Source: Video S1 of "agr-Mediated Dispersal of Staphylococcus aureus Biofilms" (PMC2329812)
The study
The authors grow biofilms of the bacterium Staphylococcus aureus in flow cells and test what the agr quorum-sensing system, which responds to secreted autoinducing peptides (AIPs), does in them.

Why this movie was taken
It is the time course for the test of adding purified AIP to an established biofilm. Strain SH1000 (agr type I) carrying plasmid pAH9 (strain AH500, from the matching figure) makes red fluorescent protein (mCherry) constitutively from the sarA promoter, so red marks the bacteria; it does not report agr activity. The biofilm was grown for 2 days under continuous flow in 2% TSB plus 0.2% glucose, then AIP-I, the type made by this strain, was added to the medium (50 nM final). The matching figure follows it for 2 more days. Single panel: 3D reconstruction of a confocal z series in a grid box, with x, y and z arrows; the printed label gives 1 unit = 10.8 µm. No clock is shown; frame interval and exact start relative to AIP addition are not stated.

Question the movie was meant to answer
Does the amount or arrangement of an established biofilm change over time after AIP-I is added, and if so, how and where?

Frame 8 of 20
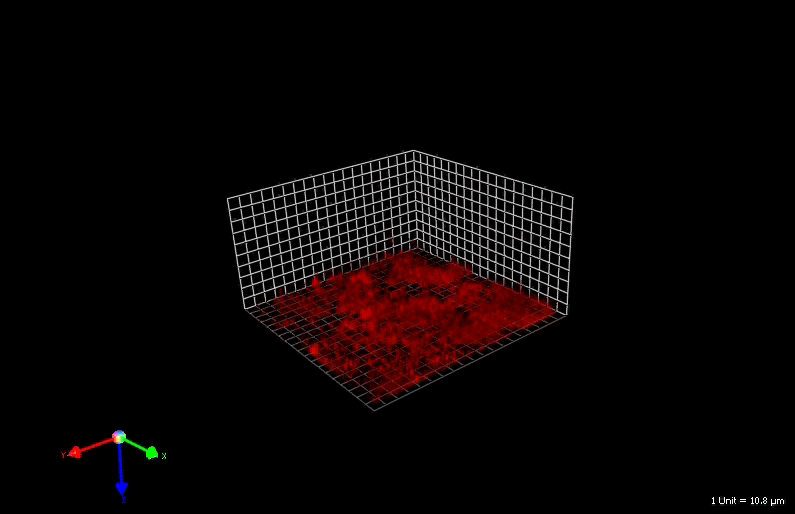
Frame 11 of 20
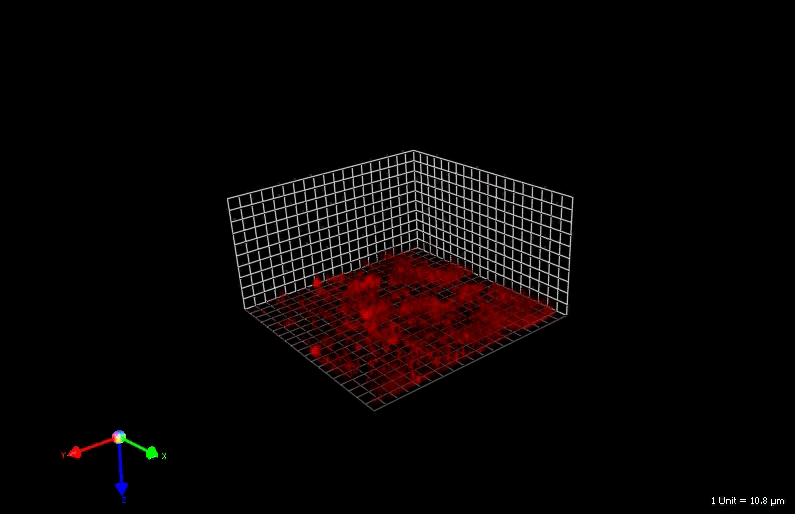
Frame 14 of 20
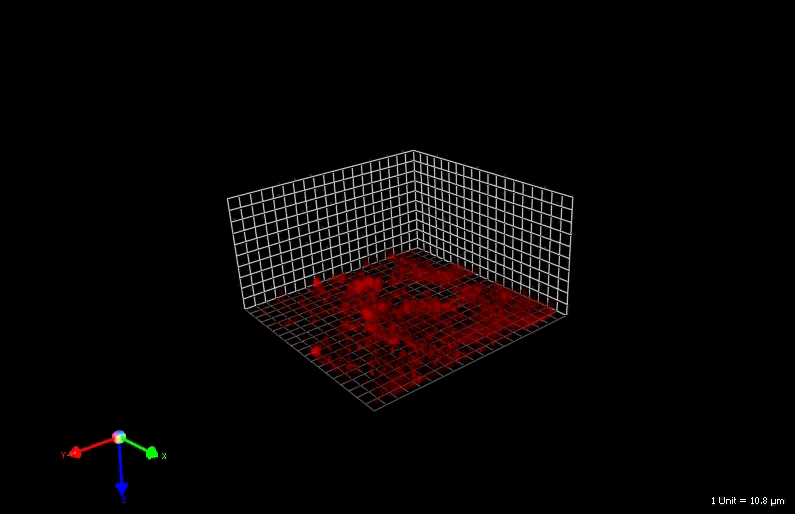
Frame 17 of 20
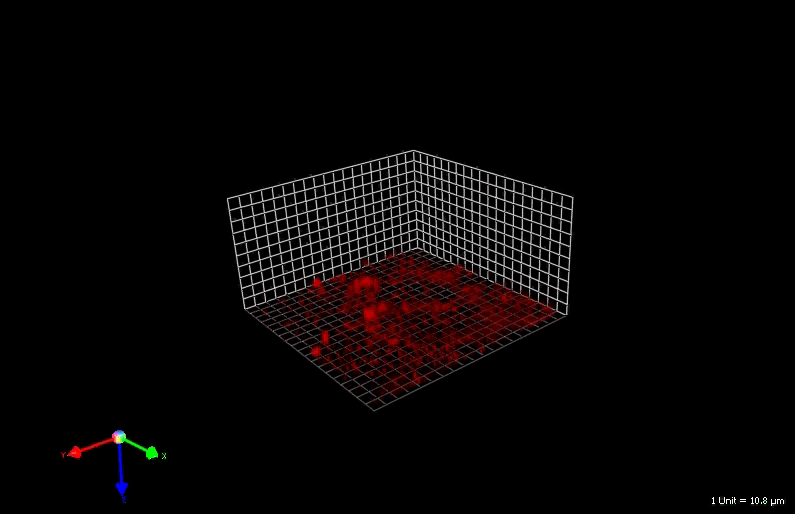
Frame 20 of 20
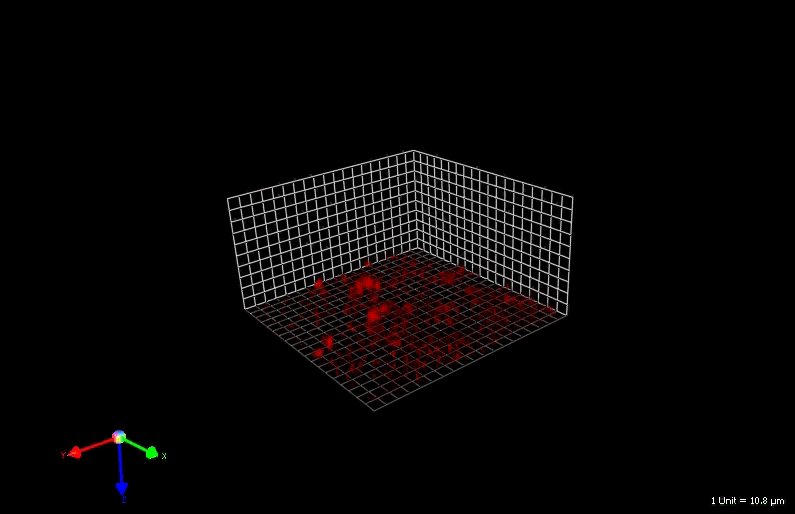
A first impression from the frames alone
A few fixed clusters resist dispersal while neighbouring cells disappear. Seen: several compact clusters stay in place and bright from about frame 8, while the cover between them is lost. The low-x cluster hardly shrinks, whereas the central one is trimmed at its edges. Known: agr activity can be bimodal, and low pH dampens agr. Inference: the survivors may be agr-inactive, protected by an acidic interior, or held by matrix that proteases do not digest. A refractory subpopulation under saturating external AIP would matter, because signal supply would then not be what limits their dispersal.

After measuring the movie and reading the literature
Some biofilm clumps outlast signal-triggered dispersal, but still shrink
In one movie of a Staphylococcus aureus biofilm after a dispersal signal is added, only 3 of 50 bright spots kept at least four-fifths of their brightness to the end while the rest faded; 3 of 4 followed clusters still shrank, and the paper's own figures already show similar leftovers.

First, what cannot be decided: this movie has no agr reporter, matrix, pH or viability signal, so the proposed causes of survival are untested.

What is seen: after the biofilm's own signal peptide is added, the carpet thins, opens into islands and leaves clumps. On the flattened floor (about 205 µm per side), the median falls from 72 at frame 9 to 19 at frame 20 while the brightest 0.1% stays at 157-174. Bleaching or gain alone would dim both. The grid is still, and the red pattern shifts 2-3 µm.

How many clusters resist? I took all 51 bright maxima at frame 9 without regard to fate. One is contaminated by a late arrival. Of the other 50, 3 keep at least 80% of their peak, at essentially two sites, low-x and central; 27 of 51 lose more than half. One frame earlier, 5 of 51 pass, so the number depends on where one stops. Retention rises with brightness (rho 0.42), as a gradient rather than two classes.

Most results count against 'refractory'. Of four clusters followed, three are still shrinking over frames 15-20; the central one falls from 1041 to 281 area units between frames 10 and 20, and low-x from 686 to 450. Only the small x=0-edge cluster is level. A high-y cluster appears at frame 17, so it did not survive in place. Other bright patches vanish.

My preferred account, uneven progressive detachment (about 50%), also has a weak point. If clumps lasted because loss works inward from edges, distance from an edge should predict retention; with brightness held constant it barely does (partial rho 0.02-0.14). Thickness and anchoring remain inferred.

The source figures show remnants in all six AIP-treated dispersing panels at day 4; Fig. 9A reports 91.3% detached. The text says all cells with detectable reporter had left by day 4, so reporter-negative remnants are already there. But Fig. 9A's day-3 islands are reporter-positive: islands can respond and linger. Red-only remnants could be never-on, switched off, or dead material. Proteinase K leaves similar clumps. 'Saturating' AIP is unsupported: 50 nM against about 400 nM estimated in culture.

agr-off survival stays possible (about 20%), helped by agr bimodality (PMC5595439), weakened by homogeneous agr-dependent expression in microcolonies (PMC6960292). What is left as new over PMC2329812 is small: the fate of individual clusters in one field. Reporter imaging of the same clusters to well past day 4 would decide: never-on clusters support the novel reading; late-on, late-leaving clusters refute it.

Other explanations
(a) agr-off survivors, about 0.2 as main cause. For: the text says all cells with detectable GFP had detached by day 4; 4A and 9A remnants look red only; agr bimodality is published. Against: 9A day-3 islands GFP-positive; red-only does not separate never-on from switched off, reporter loss or, in 9A (propidium iodide), dead cells/DNA; agr-dependent psmβ is fairly homogeneous in microcolonies. Untested here: no reporter.
(b) Matrix that proteases do not digest, or stronger anchoring, about 0.15. For: remnants after proteinase K; PSM-amyloid biofilms resist enzymes. Against: that resistance was in PNG medium, while TSB-glucose biofilms disassembled. Untested: no matrix stain.
(c) Acidic interior keeping agr low, about 0.05. For: low pH represses RNAIII. Against: P3 was induced by AIP in such biofilms (4A). Untested: no pH map.
(d) Aggregates arriving and reattaching, about 0.05 for the main clusters, likely for cluster B at f17 (1 of the 5 clusters followed), though re-exposure or incoming debris is not excluded.
(e) Display/bleaching: about 0.05; cannot alone give the changing cluster-to-floor ratio, but gain or focus varies (f13-14), and a rendering that compresses bright values could hide loss from cluster cores.
'Saturating' AIP is not established: 50 nM vs the authors' ~400 nM estimate for culture supernatant.

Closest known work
Nearest: PMC2329812 (source, opened by passages and figures). Same: compact remnants after AIP, GFP-negative at day 4, about 9% biomass left. Left as new: only the within-field tracking, i.e. that in this one movie 3 of 50 peaks hold, 3 of 4 clusters keep shrinking and one cluster appears late.
PMC5595439 (opened by passages): agr bimodality, on and off populations even in simulated AgrA~P saturation; differs in aggregates and an orthogonal system, not AIP-treated flow-cell biofilm.
PMC6960292 (opened by passages): Agr-independent exodus leaves scattered cells that later form microcolonies; psmβ fairly homogeneous; earlier stage.
PMC3369951 (opened by passages): enzyme-resistant SH1000 biofilm in PNG through PSM amyloid, sensitive in TSB-glucose; whole biofilm, not clusters.
PMC4275032 (opened by passages): dispersal review; nothing on AIP-refractory clusters in passages read.
PMC4244807, PMC10482373: openings only.

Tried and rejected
Uniform bleaching/gain as sole cause: rejected by ratio change, though the f13-14 jump is real. Grid drift: zero. Hindsight choice of clusters: redone blind at f8-f12; the effect survives but is graded and rests on 3 of 50 peaks. Edge erosion/thickness as explanation: only weakly supported (partial rho 0.02-0.14). 'All fixed from f8': rejected for cluster B. 'Refractory': against in 3 of 4 clusters. Early brightness as predictor: weak (f6 rho 0.42). First pass cropped the front of the floor and was replaced. Original figure files were not available to scripts, so reporter colours are judged by eye.

